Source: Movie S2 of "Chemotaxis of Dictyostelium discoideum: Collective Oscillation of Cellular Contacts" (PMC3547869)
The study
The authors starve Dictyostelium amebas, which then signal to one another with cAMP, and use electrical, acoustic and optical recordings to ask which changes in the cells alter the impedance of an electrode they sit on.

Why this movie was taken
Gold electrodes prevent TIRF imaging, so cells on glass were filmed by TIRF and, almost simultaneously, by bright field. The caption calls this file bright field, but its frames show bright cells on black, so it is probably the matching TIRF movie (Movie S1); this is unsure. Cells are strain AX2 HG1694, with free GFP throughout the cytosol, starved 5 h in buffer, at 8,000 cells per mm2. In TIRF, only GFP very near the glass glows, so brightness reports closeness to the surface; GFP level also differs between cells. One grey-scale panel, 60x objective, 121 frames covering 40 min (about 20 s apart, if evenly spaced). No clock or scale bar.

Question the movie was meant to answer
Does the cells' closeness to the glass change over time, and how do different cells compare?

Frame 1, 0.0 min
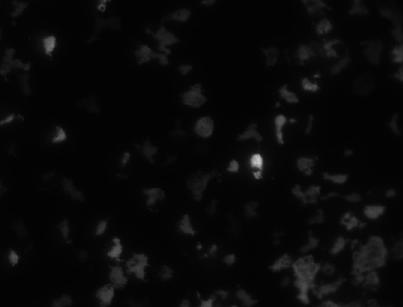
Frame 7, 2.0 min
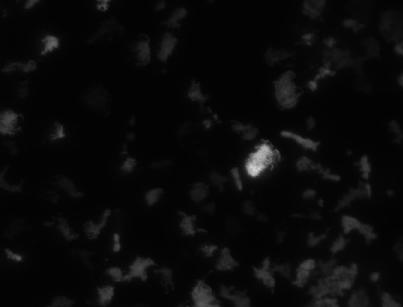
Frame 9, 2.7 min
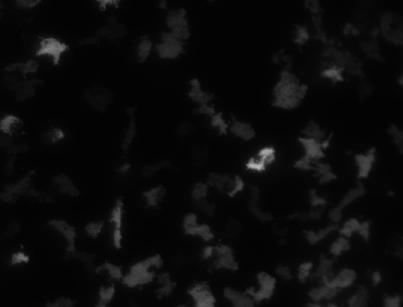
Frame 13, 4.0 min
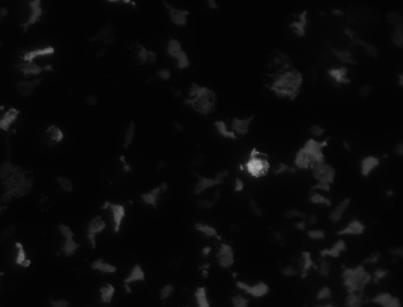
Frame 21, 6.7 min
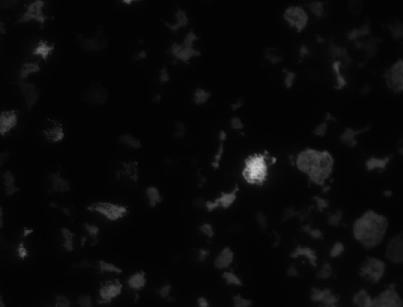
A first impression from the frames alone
One cell stays at the same spot for 40 min with a permanently speckled contact that never fills in. Seen: in nearly every contact-sheet panel from 0 to 40 min, a grainy, sometimes crescent-shaped footprint sits at almost the same place while most other footprints move or change form. It flickers between a small patch and a wider scatter of dots (for example 1.0, 20.3, 32.0 and 37.7 min) but does not become a continuous sheet, even at bursts. The earlier notes do not describe it. Established: starved amebas usually crawl and reposition over tens of minutes. Inference: the cell may be pinned by a few long-lived adhesion points, with the membrane between them held just out of TIRF range. It could also be sick, or unable to turn specks into full contact. If healthy, it would be a natural example of touchdown without stabilisation.

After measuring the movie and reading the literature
One ameba stays put on changing speckled contacts
One living starved ameba stays at the same spot for 40 minutes with an unusually speckled contact with the glass, but most of the specks change within about a minute, so a few long-lived points do not explain most of the pattern.

What cannot be tested comes first: there is no adhesion marker, no interference reflection and no second TIRF film, and this one is compressed and sampled every 20 seconds. Cause is therefore untested, and every statement concerns one cell.

The cell is real and it stays. Its footprint was followed in 119 of 121 frames with an rms displacement of 2.8 pixels. The file s008 proves to be the bright-field partner; one ameba sits there throughout, rounding, stretching and putting out projections. That rules out debris and a succession of cells, though not poor health. It moved less than most tracked neighbours (lowest 3% over 5.3 minutes, lowest 7% of 29 over 10), but those tracks are fragments, and three other spots are occupied just as constantly.

The speckle is real. At matched brightness its local contrast is about twice that of other footprints, and under 1% exceed its median. The compression grid does not account for it, as the excess is equal inside blocks. 'Never fills in' is too strong: by eye, 12 of 121 frames show a small smooth patch. The contrast index supports this only weakly, with 7 of 119 frames under the population's 95th percentile. No broad sheet was seen.

A few long-lived points do not explain most of the speckle. Once the average shape is removed, pattern correlation is 0.16 at 20 seconds and zero at 60; simulated one-minute dots give 0.69 and 0.34. Three results go against a simple reading. A fixed component holds 32% of the variance, more than in three other resident cells. It looks like a crescent, but could hide permanent points. The simulations lacked noise, and the pattern was not registered to the cell, so noise or cell-borne specks could mimic renewal. The first injected-dot control was insensitive. I infer, without proof, brief contacts under a constantly remodelled underside.

That is ordinary for this organism. The nearest paper opened reviews small, short-lived spots, with actin dots lasting 15-20 seconds, and also long-lived paxillin foci. What is left as new is one unlabelled cell keeping this look in one place for 40 minutes. Non-aggregating cells are reported motile, and fate is unknown here.

Wave coupling was not detected, but all other single-cell tracks failed the same test, so it says nothing special.

The source paper does not describe such a cell. Its Fig. 5B shows a similar one without comment, not matched to this cell. Figures 1-4, 7-10, S1-S3 and S5-S7 were not opened because calls ran out.

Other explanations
(1) A few long-lived pinning points: disfavoured as the main source of speckle by the loss of correlation within 60 s, not excluded as a minority in the fixed crescent (32% of variance); about 15%. (2) Sick or weakly competent live cell: not testable, compatible with the main account; about 25%. Dead cell or debris: against continual shape change; <2%. (3) Different cells in turn: against the continuous bright-field sequence; <2%. (4) Compression, noise or brightness as sole cause of speckle: against block-interior and brightness-matched tests; about 5%. They may still speed the apparent renewal. (5) Fixed illumination or glass pattern: against renewal; <5% for most speckle, not excluded for the fixed part. (6) Cell-borne surface folds or organelle exclusion rather than contacts: not tested; about 15%. (7) Non-aggregating loner: reported loners are motile and 40 min cannot settle fate; about 10%. Some rivals overlap, so these do not sum to 100%.

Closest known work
Nearest opened: PMC9197732 (review, passages read): discrete, small, short-lived attachment spots; actin dots averaging 15-20 s; paxillin foci described as long-lived and stationary; aggregation-competent cells touching over <10% of their surface. Same: spotted, fast-renewing contact. Differs: labelled actin or adhesion proteins. Left as new: only that 1 live cell showed this look in one place for 40 min. PMC12505270 (opened, passages): paxillin adhesion lifetime depends on vinculin; no resident cell. PMC4184345 (opened, passages): up to 15% of starved cells do not aggregate but are motile; no contact imaging. PMC4172474 (not opened, abstract): adhesion falls at least 10-fold in the first 6 h of development.

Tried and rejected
Raw speckle recurrence (0.55 at 20 s, 0.52 at 20 min) suggested permanent dots, but the left-edge cell gave 0.57 and 0.47, and the long-lag signal vanished once the average shape was removed. First injected-dot control too weak, replaced. First bright-field tracker failed; the replacement gives fragments. Wave insensitivity dropped because all other single tracks failed too. Fig. 5B match inconclusive.

